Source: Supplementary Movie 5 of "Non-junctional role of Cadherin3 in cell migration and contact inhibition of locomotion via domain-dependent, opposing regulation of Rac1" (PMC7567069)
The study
The authors use mesendoderm from gastrula-stage Xenopus laevis embryos to ask whether Cadherin3 (Cdh3, formerly C-cadherin) affects cell migration and contact inhibition of locomotion (CIL, in which a cell stops or changes direction after colliding with another) apart from its role in cell-cell junctions. They express Cdh3 lacking its extracellular (ΔE-cdh3) or cytoplasmic (ΔC-cdh3) domain.

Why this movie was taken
It belongs to the single-cell collision assay and shows the ΔC-cdh3 condition. Embryos were injected with mRNA; mesendoderm was dissociated at stage 11.5 and plated on fibronectin-coated glass in low calcium and magnesium medium, in which cells can migrate and collide without aggregating. The legend says brightfield on an inverted microscope; no fluorescent marker is mentioned, although cells appear bright on a dark background. Single panel; frames 30 s apart according to the legend; printed clock 0 to 60 min. Scale bar 20 µm.

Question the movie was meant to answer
How do single cells expressing ΔC-cdh3 move, and what, if anything, happens to their movement if they contact another cell?

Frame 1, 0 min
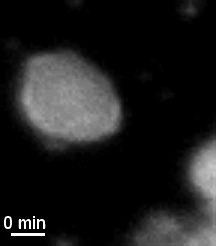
This large cell is a mesendoderm cell taken from the gastrula's leading tissue, which in the embryo crawls as a cohesive sheet over fibronectin on the blastocoel roof. Integrins (mainly α5β1 in this tissue) grip fibronectin, Rac-driven actin polymerisation pushes out lamellipodia, and actomyosin pulls the rear along. Cdh3 normally joins neighbours through its calcium-dependent extracellular domain, while its cytoplasmic tail binds p120- and β-catenin, the latter linking through α-catenin to actin. ΔC-cdh3 keeps the extracellular domain but lacks that tail, so it cannot signal or anchor actin through it; endogenous Cdh3 is presumably still present. With low divalent cations weakening adhesion, the assay asks whether such a cell migrates persistently, and whether touching another cell makes it stop, retract or turn.

At the start the cell is isolated, roughly 50–60 µm across and broadly rounded with blunt corners. It is at most weakly polarised: its margin fades over about 8–9 µm along one long flank and over about 4–7 µm along most of the rest, so a thin lamella may already mark a weak front there, though contrast comes mostly from the thick, yolk-filled body. A faint fringe along the opposite edge may be a thin protrusion, or out-of-focus membrane. Potential collision partners lie nearby, separated by a clear gap of about 40–45 µm, so any movement before contact will serve as its baseline.

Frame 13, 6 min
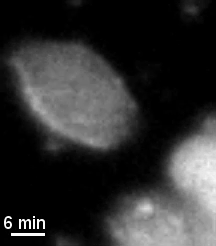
The ΔC-cdh3 cell is polarising and spreading on fibronectin before any contact. Over six minutes it changes from a rounded body to a lens shape as both pointed ends extend by roughly 5–10 µm, and its dimming suggests that the yolky body is flattening. Its convex flank advances while the opposite flank draws in and becomes taut, with a sharp, bright rim. The cell is thus moving slowly broadside, about 1 µm/min, and not along its long axis. Probably Rac-driven protrusion spreads the broad front and ends, while actomyosin tension gathers a thicker rear edge between adhesions.

The faint fringe noted earlier stays put as the rear flank retreats, so it is more likely a trailing tether or deposited material than a leading protrusion.

The two neighbours, apparently overlapping or touching each other, have approached by over 10 µm, but a clear gap remains. This cell's shape change therefore cannot be a collision response; migratory polarity has formed here without cell contact.

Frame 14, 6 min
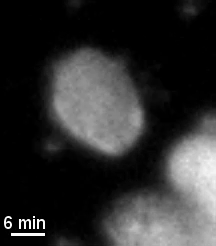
The ΔC-cdh3 cell abruptly lets go of one end and shortens, converting its spread lens shape into a compact oval. Within the same clock minute, the pole farthest from the neighbours withdraws by about 25 µm, while the pole nearest them advances only a few micrometres. This is far faster than the earlier crawl of about 1 µm/min, so it is probably recoil: integrin attachments to fibronectin fail at that pole and stored actomyosin and cortical tension pulls it in. Active RhoA-driven contraction could contribute. The brighter body suggests that it is thickening as its footprint shrinks.

The retraction shifts the cell's centre toward the neighbours, so the far pole now acts as a rear, revising the purely broadside movement described earlier. A gap of roughly 15–20 µm still separates the visible cell bodies, so this collapse is not evidently contact-induced; even an isolated cell can retract sharply, which matters when judging CIL later. The faint fringe again stays in place, favouring deposited material.

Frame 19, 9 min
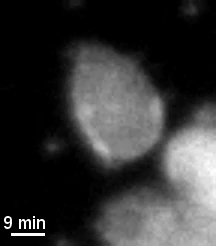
The ΔC-cdh3 cell recovers from its recoil and crawls toward the nearer neighbour, re-spreading as it goes. Its facing flank advances about 12 µm in three minutes, fastest at first and then about 3 µm/min. The opposite flank follows in steps, including a jump of about 6 µm within 30 s, suggesting that rear adhesions release in batches under actomyosin tension. A faint veil lay ahead of the advancing flank and the body has now moved into that space, so it was probably a thin lamella gripping fibronectin.

The cell also lengthens again by several micrometres and its far pole thins and flares, so that pole is not a stable rear; broadside migration has resumed.

The neighbour has moved only 2–3 µm, so this cell closes most of the gap, which falls to about 5 µm or less between visible bodies. Thin lamellae could already touch unseen. The slowing came mostly early and the flank keeps advancing, so no CIL response is evident yet.

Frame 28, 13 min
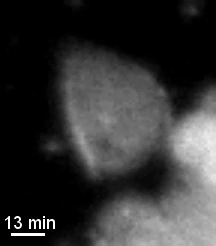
The ΔC-cdh3 cell probably makes its first contact by about 10 min, then stops translocating but keeps spreading. The dark gap to the brighter neighbour is already shallow at 9 min and has filled to the cell's own brightness by 10 min. Its facing flank gains about 5 µm, mostly before 11 min, and stalls where it meets that neighbour. Its opposite flank, which had been following in steps, now bulges outward by about 4–5 µm, and the pole on that side extends by about 10 µm. With both sides expanding and the body dimming, the cell is probably flattening onto fibronectin as protrusion outpaces rear contraction, without reversing direction.

From about 11 min the neighbour's body shifts away by roughly 5 µm and also slides along the contact. A bridge near the lower end of the contact fades, while a dim band, probably thin lamella, still spans the upper part.

The stall could be early CIL or simple physical blocking. The cell shows no collapse of its contacting flank, and its earlier recoil shows that it can retract sharply. The neighbour's shift could be a CIL response or independent movement.

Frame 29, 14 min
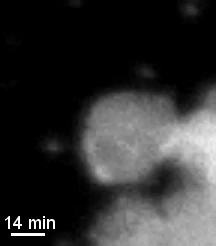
The ΔC-cdh3 cell loses its hold at the free pole again, and its body snaps toward the neighbour it was touching. Within about a minute the pole pulls in by roughly 35–40 µm, the tapered body becomes compact and rounded, and its centre shifts by about 15–20 µm. As in the 6 min recoil, integrin-fibronectin attachments there probably failed under actomyosin tension. The brighter body suggests thickening as the footprint shrinks.

The contacting side holds and even gains a few micrometres, while the brighter neighbour, whose end is now tapered, pushes about 6 µm toward or across it. The dim band has become a broad overlap of the cell bodies, though the images cannot show whether they adhere or which lies on top.

Classical CIL would collapse the contacting protrusion and repolarise the cell away; here only the free side collapses. A contact trigger is possible, but the similar recoil before contact makes spontaneous release at least as likely.

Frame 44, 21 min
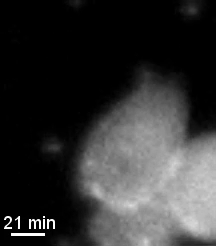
The ΔC-cdh3 cell exchanges one contact partner for two others, then extends a free end while the new contacts persist. It advances about 10–15 µm toward the lower cells and its lower margin meets the dim one by about 15–16 min, before the first contact has ended. The bright first partner then lets go: its link narrows by 16 min, a gap opens by about 17–18 min, and it withdraws nearly 30 µm, out of view, by 20 min. The ΔC-cdh3 cell's own flank does not retract, so the separation looks like the partner's rear releasing or a CIL-like response in that cell.

Meanwhile, a second lower cell, brighter than the dim one, closes the slit beside this cell's flank by 17–18 min, and from 19 min their bodies overlap. From about 18 min the opposite pole of the ΔC-cdh3 cell extends roughly 6–7 µm into free space as a dim, probably thin lamella; its pointed tip overlaps a stationary speck, which exaggerates it.

Protrusion away from contact could be early CIL repolarisation, perhaps with Rac favouring the free edge. However, the contacting side has not collapsed or detached, and similar spreading followed the first, pre-contact recoil.

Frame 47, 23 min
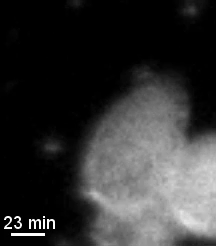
The ΔC-cdh3 cell remains in contact and barely translocates over these two minutes, changing its shape locally instead. Its free pole stops advancing and becomes blunter, separating visually from the stationary speck, so the pointed tip was largely that speck and overstated protrusion away from contact. The free flank shifts by no more than about 2 µm.

Where that flank meets the dim lower cell, the rounded corner sharpens into a short, bright spur. This is probably a site still anchored to fibronectin or the neighbour while cortical tension draws the adjoining edge taut, though a small new protrusion is possible. Along the brighter of its two lower neighbours, the distinct bright seam blurs into a broader band, suggesting increased overlap or changing thickness; brightfield cannot show whether adhesion has strengthened.

Neither contacting side visibly collapses or detaches, and the free pole has not driven the cell away. Translocation is thus stalled without completed CIL repolarisation, but simple crowding between neighbours could also explain this.

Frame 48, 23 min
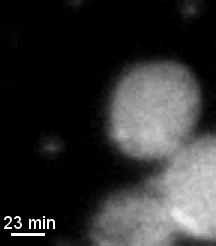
The ΔC-cdh3 cell now collapses its contacting side and springs away from its neighbours, the reverse of its 14 min recoil, when only the free side let go. Within the same clock minute its lower contacting edge withdraws by about 30 µm and the adjoining flank by about 15 µm, while the free pole holds and gains only a few micrometres. The body rounds up, brightens and shifts about 20 µm away. Adhesions under the contacting side, including the anchored spur, have probably failed under actomyosin tension, leaving the free pole as the remaining grip.

A dark gap now separates it from the dim lower neighbour, but a narrow, dim link or overlap with the brighter one may persist. Neither neighbour visibly recoils.

This is the cell's most CIL-like behaviour so far, roughly 6–8 min after it met the two lower cells. A wild-type cell filmed in the same assay also leaves its partner by a sudden recoil, about 3 min after touching it. However, this cell also recoiled before any contact, so one event cannot establish the trigger; sustained protrusion and migration away would strengthen the CIL reading.

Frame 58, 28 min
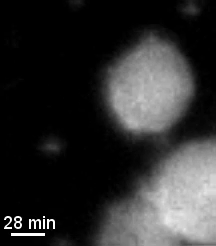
The ΔC-cdh3 cell follows its recoil with net movement away from both neighbours, its centre shifting about 15 µm in roughly five minutes. The contact side pulls in a further 6–7 µm by 24 min, then nearly stalls while the free pole creeps outward and its margin squares off between two corners, probably adhesion sites. Between 27 and 28 min the free pole becomes pointed and advances about 9 µm as the rear follows by about 7 µm. The near-simultaneous shift suggests that new protrusion gripped fibronectin and pulled while the remaining rear attachments released; a faint fringe around the tip may be thin lamella.

The narrow link to the brighter neighbour gives way to a clear gap, with only a faint haze, perhaps a retraction fibre. That neighbour extends further over the lower one and does not follow.

Collapse, separation and movement away strengthen the CIL reading, and suggest this response can occur with ΔC-cdh3 present, though endogenous Cdh3 could support it. Spontaneous repolarisation remains possible.

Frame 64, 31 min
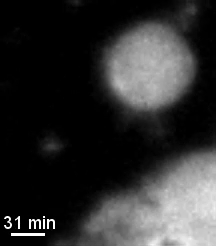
The ΔC-cdh3 cell keeps migrating away from its former partners, now by continuous crawling and not by recoil. Its centre moves about 12 µm in roughly three minutes and its rear follows by about 13 µm, in small steps without a snap, so rear adhesions are probably releasing about as fast as the front regrips. A faint haze left behind the rear may be retraction fibres or thin trailing membrane.

The pointed tip swings sideways by 29 min, toward a small speck ahead, then blunts while the leading flank advances. A faint strand still spans to the speck, probably a thin protrusion gripping there, though the speck may exaggerate it. The body becomes nearly circular, so a round yolky outline here does not mean a stationary cell.

The gap to the neighbours widens from about 10 to 30 µm, aided by the brighter neighbour's edge receding about 6 µm; the lower one spreads outward elsewhere. This sustained escape further supports CIL, but a single cell cannot exclude chance repolarisation.

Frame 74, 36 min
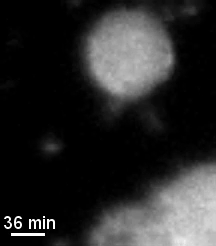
The ΔC-cdh3 cell keeps moving away from its former partners, then loses its steady direction about 12 min after separation. It barely translocates until 33 min, then by 35 min its rear advances about 10–13 µm toward the speck, to which a thin strand still runs. Probably that strand is gripping fibronectin or the speck while rear attachments release.

By 36 min the whole body has shifted about 8 µm sideways and slightly back, while staying nearly round. The flank next to the speck withdraws and the strand breaks or fades, so the front grip has probably slipped and tension in remaining attachments has pulled the body over. The rear tapers into a new faint extension, either a thin lamella or a tether under tension; an older haze stays put nearby, consistent with a retraction fibre.

The gap still widens, from roughly 30 to 50 µm, partly because the neighbours' margin recedes. This movement without contact shows that the cell can reorient spontaneously, which keeps chance a possible explanation for its earlier turn.

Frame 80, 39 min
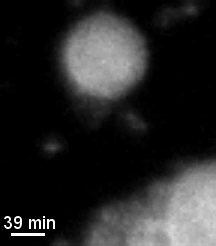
The ΔC-cdh3 cell stays free of contact and continues its new sideways course, moving another 14–15 µm in the same direction as at 36 min, away from the speck it had been reaching for. It mostly stalls for the first 1.5 min, dipping about 5 µm toward its former partners, then shifts about 5 µm within 30 s and continues in smaller steps. The body remains round, about 50 µm across. A faint patch stays beside the speck after the cell has gone, probably membrane left where the strand tore off. Small adhesions are probably slipping and regripping while cortical tension keeps the cell compact, but the consistent direction argues for weak polarity and not for rocking alone; drift of a loosely held cell could add to this.

The two faint rear extensions move with the cell, so the older haze is probably an attached fibre or membrane, correcting my view of it as left in place. The other broadens into a possible thin lamella.

The brighter neighbour's thick body draws back by about 10 µm, leaving a dimmer, thinner margin. The cell now travels roughly parallel to its former partners, with a gap of about 50–55 µm, so the CIL reading rests mainly on the earlier escape.

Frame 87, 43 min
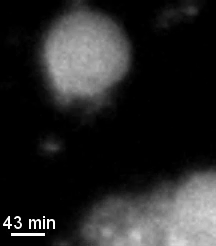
The ΔC-cdh3 cell stays free of contact and keeps going the same way, ending another 11 µm sideways, roughly parallel to its former partners. Since 36 min it has covered about 26 µm in this direction, near 4 µm/min, in short, uneven steps. It first bulges and settles 4–5 µm back toward the neighbours by 40 min, then jumps about 6 µm sideways within 30 s and slows. Around 42 min a corner on its rear margin becomes a short, bright spur, vanishes as the body lurches 6–8 µm away from the neighbours, then partly returns as the body rebounds. Probably a few adhesions are holding elastically while actomyosin tension tugs against them; rocking of a loosely attached cell fits the back-and-forth part, but less well the steady sideways progress.

The outlying rear haze follows the sideways jump, then merges or retracts, supporting attachment to the cell. At the opposite pole a faint neck now reaches a small speck, perhaps a renewed front grip.

The brighter neighbour recedes another 5 µm or so. With no contact, this stepwise travel belongs to the spontaneous baseline; it neither repeats nor undoes the earlier escape.

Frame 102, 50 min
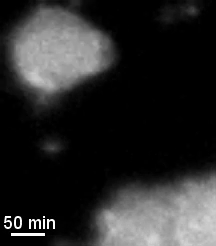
The ΔC-cdh3 cell stays free of contact, first spreading slowly and then lurching sideways, in the direction it had been travelling since 36 min. The spur on its rear margin is gone by 44 min. Until 49 min one flank creeps outward about 6–7 µm while the opposite flank stays put, so the cell lengthens to nearly 60 µm. Then, within 30 s, the advancing flank jumps about 11 µm and the trailing flank follows by about 8–9 µm, leaving the body as long as before but angular.

The trailing end becomes a blunt corner with a dim, probably thin cap, suggesting that some adhesions there still hold while new grip or released tension carries the body forward; a new lamella at that corner is also possible. The cell also slides off the speck at its upper pole, so any grip there was temporary, while the rear extension narrows and travels with it.

The neighbours' nearest margin holds its position, and part of the dim lower cell even edges forward, so the gap, steady at about 57 µm, widens to about 67 µm through this cell's own lurch. About 26 min after separation, slow spreading followed by sudden release fits spontaneous stick-slip migration better than a delayed CIL response.

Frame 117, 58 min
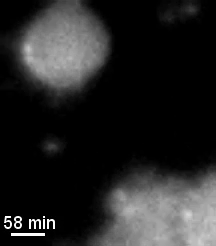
The ΔC-cdh3 cell completes its sideways run, then rounds up and swings back, suggesting a body held by a few flexible attachments. By 52 min it travels a further 10–12 µm, parallel to its former partners, carrying its angular trailing corner with it; adhesions there were therefore already slipping. Its leading flank is out of view from about 51 to 55 min, so its full reach is unknown. It next shifts about 8–10 µm away from the neighbours, loses the corner by 55 min as it drops about 17 µm back toward them, then rebounds diagonally by about 20 µm by 57 min. Its net displacement over these eight minutes is only a few micrometres.

The nearby speck stays fixed, so stage drift is not the cause. The rear extension briefly reaches toward that speck at 55 min, then shortens, probably an elastic tether or weak, temporary grip. A bright patch moves along the flank, so the body may also be rolling.

The neighbours' near margin now advances about 8 µm as a rounded lobe, but a wide gap remains. More than 30 min after separation, this contact-free swinging ends the sideways travel and adds nothing to the CIL case.

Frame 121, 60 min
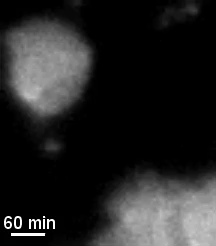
The ΔC-cdh3 cell ends the hour still lurching and pivoting rather than migrating persistently. It shifts about 8 µm sideways within 30 s, then drops about 13 µm toward the nearby fixed speck by 59 min, and largely holds there. As it drops, its opposite pole pulls clear of the upper speck, so a grip there may have failed and let tension in the remaining attachments swing the body over.

The bright patch travels from the side toward the lower flank, by roughly 45° around the body. This strengthens the idea of turning or rolling, although internal yolk movement could contribute. The pole facing the speck then tapers, with a faint haze toward it: probably a tether or thin lamella, but engagement is unproven.

The neighbours hold their margin and remain roughly 55–60 µm away, so this is contact-free movement. The CIL case therefore still rests on the collapse at 23 min and the escape that followed to about 35 min: suggestive of CIL with ΔC-cdh3 present, but not conclusive from one cell that also recoils and turns spontaneously.

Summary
Mesendoderm cells crawl by gripping fibronectin through integrins, extending thin lamellae and releasing rear adhesions under actomyosin tension. ΔC-cdh3 retains Cdh3's extracellular domain but lacks the catenin-binding tail; endogenous Cdh3 is presumably still present. The followed cell spread into a lens and crawled broadside by 6 min, then abruptly shortened before any contact. It re-spread and approached a bright neighbour, making probable contact by about 10 min. At 14 min its free end snapped toward that neighbour, which let go by about 17–18 min and left the view by 20 min. By then the cell had met two other, lower cells, at about 15–18 min, and it stalled against them. Late in minute 23 its contacting side retracted, and it then moved away until about 35 min, apart from a stall before 33 min. From 35 to 52 min it travelled nearly 60 µm sideways, roughly parallel to these cells, in uneven steps with a near-halt from 43 to 49 min. It then swung back and forth, possibly rolling, to 60 min, ending about 20 µm from its starting position. Repeated build-up of tension and adhesion failure probably explains this stick-slip movement.

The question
Partly answered. This ΔC-cdh3 cell moves before contact, so losing the tail from the expressed protein does not abolish motility here, but its progress is irregular. Its first contact, lasting about 7–8 min, brought a stall and free-side recoil without clear CIL by this cell; the neighbour separated instead. The second, lasting about 6–8 min, ended in contacting-side collapse and separation (23–28 min), then escape, with a gap of about 50 µm by 36 min. That sequence resembles CIL. In the study's wild-type movie a pair touches for about 3 min and also parts by sudden recoil, whereas a ΔE-cdh3 pair stays together for some 20 min; this cell therefore ends contact as the wild-type pair does, though more slowly. However, its sharp recoil at 6 min and its later lurches occurred without contact, thin lamellae are poorly visible, and single examples cannot show whether ΔC-cdh3 changes migration or CIL.

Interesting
First, the cell recoiled sharply at 6, 14 and 23 min, once before contact. A ΔE-cdh3 cell in the companion movie also recoils before touching anything, so this is probably a general property of these cells and not due to ΔC-cdh3. Actomyosin tension probably exceeds integrin grip periodically; I am fairly confident of release, less so of its cause. Traction-force microscopy with labelled paxillin and myosin, and mild ROCK inhibition, could test this.

Second, after separation the cell mostly stayed compact, without regaining its early lens shape, yet still travelled. Contact may have left lasting contractility or weakened adhesion, but light damage or declining health is possible. Confidence is low. Comparing spreading in collided and never-collided cells, at reduced light dose, with RhoA and Rac sensors, would help.

Third, the two lower cells remained close or overlapping throughout, while both this cell and its first partner left. Residual adhesion, differing ΔC-cdh3 levels or simple crowding could explain it; confidence is low. Membrane labelling with confocal imaging, tagged ΔC-cdh3 and calcium chelation could distinguish adhesion from overlap and relate expression to separation.

